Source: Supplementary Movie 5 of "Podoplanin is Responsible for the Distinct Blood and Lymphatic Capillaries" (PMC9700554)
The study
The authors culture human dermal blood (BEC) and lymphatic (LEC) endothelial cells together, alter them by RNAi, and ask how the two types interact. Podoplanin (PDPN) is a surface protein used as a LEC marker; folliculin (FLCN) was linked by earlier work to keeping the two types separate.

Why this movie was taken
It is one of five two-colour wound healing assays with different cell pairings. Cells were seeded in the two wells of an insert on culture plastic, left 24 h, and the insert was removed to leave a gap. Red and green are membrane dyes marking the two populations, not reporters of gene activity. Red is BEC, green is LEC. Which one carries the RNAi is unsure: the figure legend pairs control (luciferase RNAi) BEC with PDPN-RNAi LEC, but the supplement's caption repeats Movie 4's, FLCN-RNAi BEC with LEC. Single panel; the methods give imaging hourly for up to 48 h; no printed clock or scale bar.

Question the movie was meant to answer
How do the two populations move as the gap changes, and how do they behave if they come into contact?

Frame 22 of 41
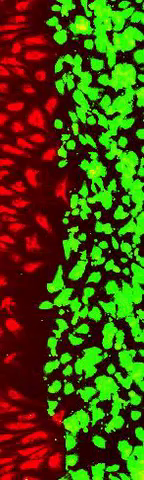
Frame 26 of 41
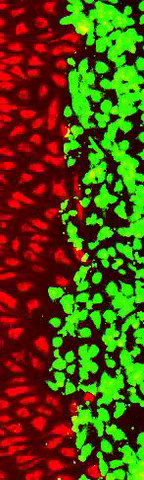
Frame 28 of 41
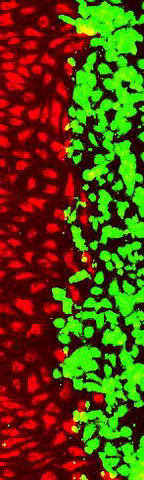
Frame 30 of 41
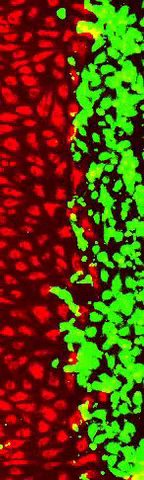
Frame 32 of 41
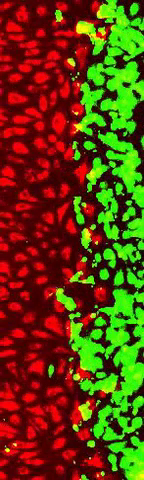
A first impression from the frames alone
The broken-up LEC sheet becomes dense again as BECs press on it, then loosens once more. Seen: by frames 20-23 the dyed LECs are separate bodies with wide dark spaces, including a large void near the bottom. By about frames 28-32 many of these spaces have closed into near-continuous patches, and after about frame 35 the LECs separate again. Loss of dye from cell edges alone should not reverse, so at least the refilling needs LEC movement, spreading or crowding. Inference: the BEC sheet may compress the LECs towards renewed contact, followed by relaxation or renewed junction failure as single BECs enter. That would make it a transient compression pulse in the displaced tissue.

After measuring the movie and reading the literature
Lymphatic cell sheet is squeezed while retreating
In one movie, as a blood-vessel cell sheet arrives, the lymphatic sheet retreats and is squeezed by about a quarter, closing gaps that had opened; whether it is pushed is untested, and the later thinning is mostly loss of visible dyed area, which a lymphatic-only control also shows.

Limits first. This is one field, with no nuclei, junction label or force measurement. The test of whether contact starts the retreat did not come out clearly: at a middle setting LECs begin to retreat before local BEC contact in 5 of 8 row bands, at a stricter one in 1 of 8, and rows 300-360 always move with 13-16 px still open. Pushing by the BECs is therefore an inference.

What is seen is that a lymphatic sheet which had been falling apart becomes dense again. Between frames 24 and 30 dyed LEC coverage in columns 120-132 rises from about 0.60 to 0.74, then falls to 0.52 by frame 41. In columns 108-132 all 8 row bands rise, though two by only 0.01, and all 8 later fall. The crest appears near the border at frames 25-27 and farthest away at 33-34. The outermost columns fall in 6 of 8 bands while those nearer the border rise, so display scaling cannot explain it, and every threshold agrees.

The refilling is compression of the tissue. LECs near the border move at about 2 px per frame, those far away at 0.5. The flow method recovered imposed strain, and template tracking found 40 px shortened to 33. Tracked tissue shrinks in 8 of 8 bands, to 0.74 on average by frame 31, while coverage within it rises in 7 of 8. Dyed area is nearly conserved to frame 29, so cells came together rather than grew.

The loosening is something else. Tissue stays at about 0.70 of its area; it expands again in only 3 of 8 bands, while dyed area per tissue falls in 8 of 8. The LEC-LEC control, without BECs, falls in 8 of 8 as well. Fading, shrinkage or cell loss explain it, so relaxation or BEC-caused junction failure is not supported.

Sheet-wide compression was absent from the three other movies measured band by band, but local compression was not: strong shrinkage occurs in 2 of 8 LEC-LEC bands and 1 of 8 BEC-BEC bands, against 6 of 8 here. The BEC-LEC control is too sparse. Dependence on cell type or knockdown is untested.

The paper does not mention the effect, and in Figure 5e the 35 h and 48 h panels look identical. The nearest result opened shows denser epithelial sheets displacing others with density kymographs; antagonistic assays show similar backward pushing. What remains new is an endothelial case in which gaps close under compression.

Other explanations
1. Active LEC retreat (repulsion, chemotaxis or own polarity) piling up cells behind: 0.35. For: retreat begins before local contact in 5 of 8 bands at the middle setting. Against: timing is threshold-dependent and force could spread from earlier contact in neighbouring rows.
2. Display scaling, focus or dye change causing the rise: 0.03. Columns 108-132 rise in 8 of 8 bands while 132-144 fall in 6 of 8; objects converge. As cause of the FALL it is the leading reading; LEC-LEC fades likewise.
3. Stage drift or splice: 0.02. One larger shift f25-26, but uniform drift gives no convergence.
4. LEC growth or respreading as main cause of refilling: 0.05; area times coverage does not rise.
5. Homotypic density/pressure differences rather than cell identity: not exclusive, likely part of the pushing mechanism; LEC-LEC (2 of 8 bands) and BEC-BEC (1 of 8) show local compression.
6. True decompression as main cause of loosening: 0.15; tissue expands in only 3 of 8 bands (1.07-1.23), although template tracking shows mild stretch in fixed columns after f31.

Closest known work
Nearest opened: PMC9276766 (passages): colliding epithelial monolayers; wider or denser sheets displace the other down density gradients, with velocity and density kymographs, boundary motion stopping after 15-20 h and a compressive modulus estimate. Same: collision, displacement, density-linked compression. Left as new: the endothelial pair, and compression refilling gaps in an already broken-up sheet, in one field.
PMC7757824 (opened, passages): models antagonistic assays and summarises Moitrier et al. (Ras HEK sheet pushes wild type back, velocity decaying from the front), Ras MDCK cells collapsing and pushed back, and deformation waves from repulsive borders. Originals not opened.
PMC10258918 (opened, passages): BEC-LEC border fractality and border velocity; no compression behind the border in passages read.
PMC5550979 (not opened, abstract): Eph-ephrin heterotypic repulsion and border sharpening.

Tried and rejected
Contact as trigger by row timing: not established, threshold-dependent, retreat earlier than contact in 5 of 8 bands at the middle setting. Uniqueness of local compression to this pairing: rejected (LEC-LEC 2 of 8, BEC-BEC 1 of 8; a LEC-LEC band value of 0.26 may be tracer failure). Late loosening as BEC-specific: rejected (LEC-LEC 8 of 8). Elastic relaxation as its main cause: not supported (3 of 8 bands expand). Display scaling, drift, border movement alone and regrowth as causes of the rise: rejected. Peak counts as a stand-in for nuclei: flat and too noisy. First optical-flow run returned nothing; replaced and validated.

